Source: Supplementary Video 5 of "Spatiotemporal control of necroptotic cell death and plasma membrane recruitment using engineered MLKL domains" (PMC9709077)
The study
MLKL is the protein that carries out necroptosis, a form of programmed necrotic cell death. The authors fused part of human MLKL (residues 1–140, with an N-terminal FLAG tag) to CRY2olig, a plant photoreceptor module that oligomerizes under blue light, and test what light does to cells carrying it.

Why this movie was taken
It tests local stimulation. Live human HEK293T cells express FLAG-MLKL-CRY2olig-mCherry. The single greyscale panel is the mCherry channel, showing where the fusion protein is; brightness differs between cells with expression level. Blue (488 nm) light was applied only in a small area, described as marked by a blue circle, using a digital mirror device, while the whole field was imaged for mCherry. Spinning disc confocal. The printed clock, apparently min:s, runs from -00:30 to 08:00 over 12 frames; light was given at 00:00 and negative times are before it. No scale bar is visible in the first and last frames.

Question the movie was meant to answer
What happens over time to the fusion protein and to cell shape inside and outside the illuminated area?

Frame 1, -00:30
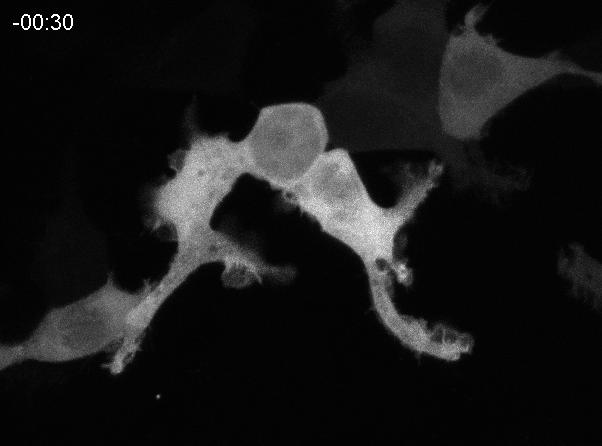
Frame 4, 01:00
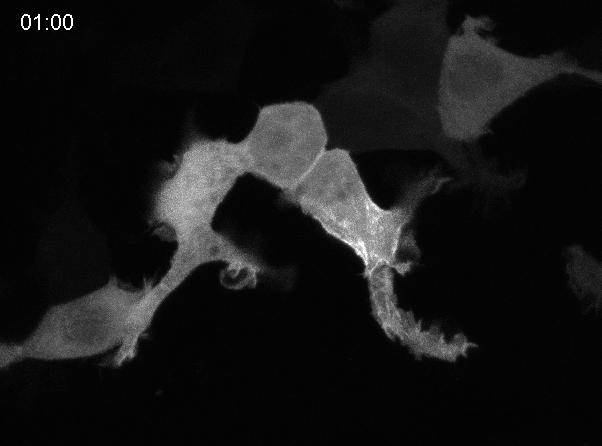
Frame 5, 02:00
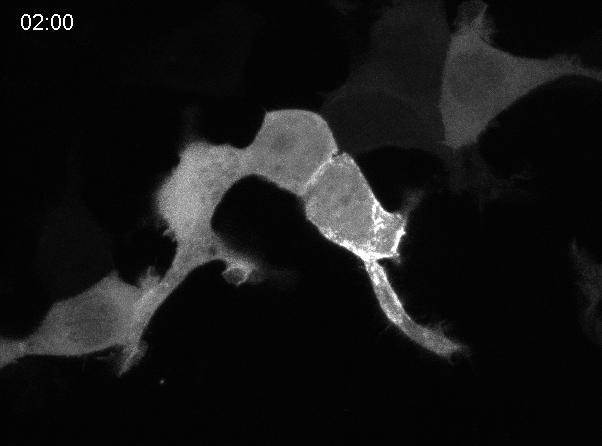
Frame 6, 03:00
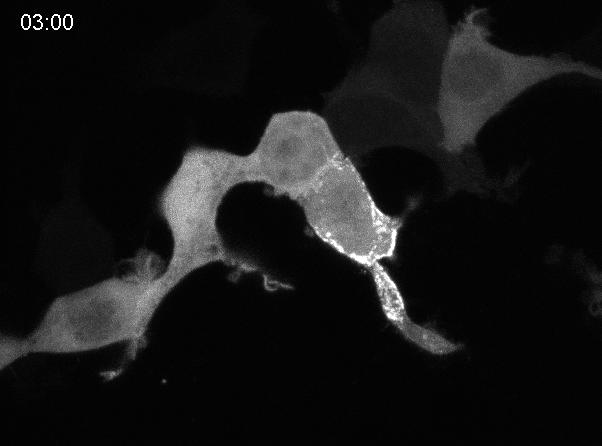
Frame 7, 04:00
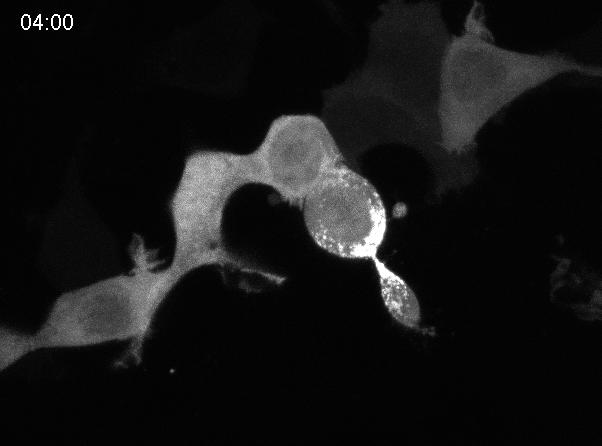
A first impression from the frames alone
Non-recruiting neighbours smooth and draw in while the responding cell is still intact. Seen: between 02:00 and 04:00 the left bright cell loses its broad ruffled fringe. Its inner margin becomes a smooth, rounded concave arch, and the cell then narrows to an arm by 05:00-08:00. Over roughly the same minutes the dim cell's ruffled skirt withdraws and its margin forms a rounded concave edge. Neither cell shows widespread membrane recruitment or clusters. Established: smooth concave arcs between adhesion points are typical of cell edges under contractile tension. Inference: a contractile response may reach the neighbours before bulk rupture, through early small-molecule leak, tension passed through the contact, sub-threshold stray light, or a field-wide disturbance. The order rules out spilled contents at the visible rupture as the initial trigger, but one cell and no control field cannot identify the cause.

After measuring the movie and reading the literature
Neighbours draw in before lit cell bursts
In one movie, both cells beside a cell killed by light began to pull in their edges one to three minutes before it burst, but some cells not touching it changed too, and no control shows whether the dying cell was the cause.

What is missing comes first. This is one movie of one dying cell, with 30 seconds of baseline and no unlit field, lit empty spot or lit cell lacking MLKL. The cause cannot be tested here.

What is seen is a change of shape in both named neighbours (2 of 2) before the target collapsed between 04:00 and 05:00. The bright left cell's outer fringe was steady to 01:00, then shrank by about a quarter by 04:00. The dim cell's nearly straight margin became an arc, its fitted radius falling from 178 pixels at 00:00 to 43 at 03:00. The first account needs one correction: the dim cell's ruffled skirt withdraws mainly from 03:00 to 05:00, overlapping rupture. Distant nuclei barely moved, so stage drift does not explain this, and the bright neighbour formed no clusters.

Several measurements speak against a neighbour-specific effect. Of four objects not touching the target, two also change: a far-right fragment from 03:00 and a faint top-left cell that shifts by up to 8 pixels, noisily, from 02:00. Two do not: the upper-right cell's top ruffle and the left dim cell. Outline change per minute rises in distant boxes as well. Edge roughness was already falling before light, and the illuminated circle is not visible. A field-wide disturbance or ordinary ruffle cycling therefore remains a serious rival at about 35%.

Other movies help little. In Video 8 a neighbour did not clearly smooth before rupture, 0 of 1. In Video 7 a touching cluster pulses in calcium before the field-wide spike, but a cell not visibly touching also brightens earlier, so spontaneous activity is possible. That movie shows calcium, not shape.

I favour an influence of the failing cell on its neighbours at about 45%. Early leak, contact signalling and mechanical release as its processes withdraw cannot be separated.

The source paper states that focal light acted 'without affecting non-light-treated cells' and links bystander calcium to rupture. Neighbour shape is not described in what was read; Fig. 2J is another field sampled too sparsely to show order. Tissue contraction in response to lysate is reported in frog epithelia (search opening only), so this would be a new case of a known kind. The decisive test is the same light pattern on a CRY2olig cell lacking MLKL, with a longer baseline.

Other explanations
1) Field-wide disturbance (imaging light, temperature, medium) or ordinary ruffle cycling: 35%. For: 2 of 4 non-touching objects change, similar field-wide rise in outline change, short baseline. Against: upper-right top ruffle persists to 04:00; left dim cell stationary; imaging was already on before 00:00.
2) Stray blue light acting on the fusion in neighbours below visible recruitment: 15%. For: the circle is not visible in the frames, so the lit area is uncheckable. Against: the strongly expressing left cell shows no clusters, while lit cells lose cytosolic fusion with a 2.6 s half-life (Fig. 2C).
3) Focus or drift artefact as the whole story: about 5%; nuclei stay put.
Purely mechanical pulling or release belongs to the lead explanation; it fits the dim arch better than the left cell's far outer edge. Spilled contents at visible rupture cannot start the left-edge and arch changes, given their order at 1-min sampling, but can add to later withdrawal.

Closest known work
Nearest OPENED: PMC9709077 (source, passages): bystander calcium/PKC at rupture, attached cells apyrase-insensitive. Left as new: a shape change in neighbours starting before rupture, seen in 1 movie, cause untested.
Opened by keyword only: PMC8438606 (LiPOP) and PMC11967802 (optoMLKL): light-driven MLKL killing; no neighbour shape change in passages returned.
NOT opened (search openings only): PMC12516192, Xenopus epithelia contract transiently in response to wound lysate and nucleotides, same kind of response, but triggered by spilled contents; PMC6893293, calcium uncaging contracts the same Drosophila cell within a minute; PMC5640625, astrocyte calcium spreads by gap junctions and ATP; PMC11947162, ferroptosis spreads through contacts; PMC8718804, blue light alters PC3 motility.

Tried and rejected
My first draft called the movie 7 calcium pulses restricted to touching neighbours; withdrawn, because a cell not visibly touching also brightens at frame 41. It also missed the top-left cell's shift. Whole-box area and perimeter mixed target and neighbours, so local boxes were used. A balloon-like bleb filling the round gap: gap intensity falls to background 4.0 by 07:00, unproven. Shifts of 2.4 px in the dim pair and left soma at 04:00 may be outline change and are not used. Movie 8 solidity was unstable because neighbours merge in the mask. Call budget is used up, so no further test can be run.

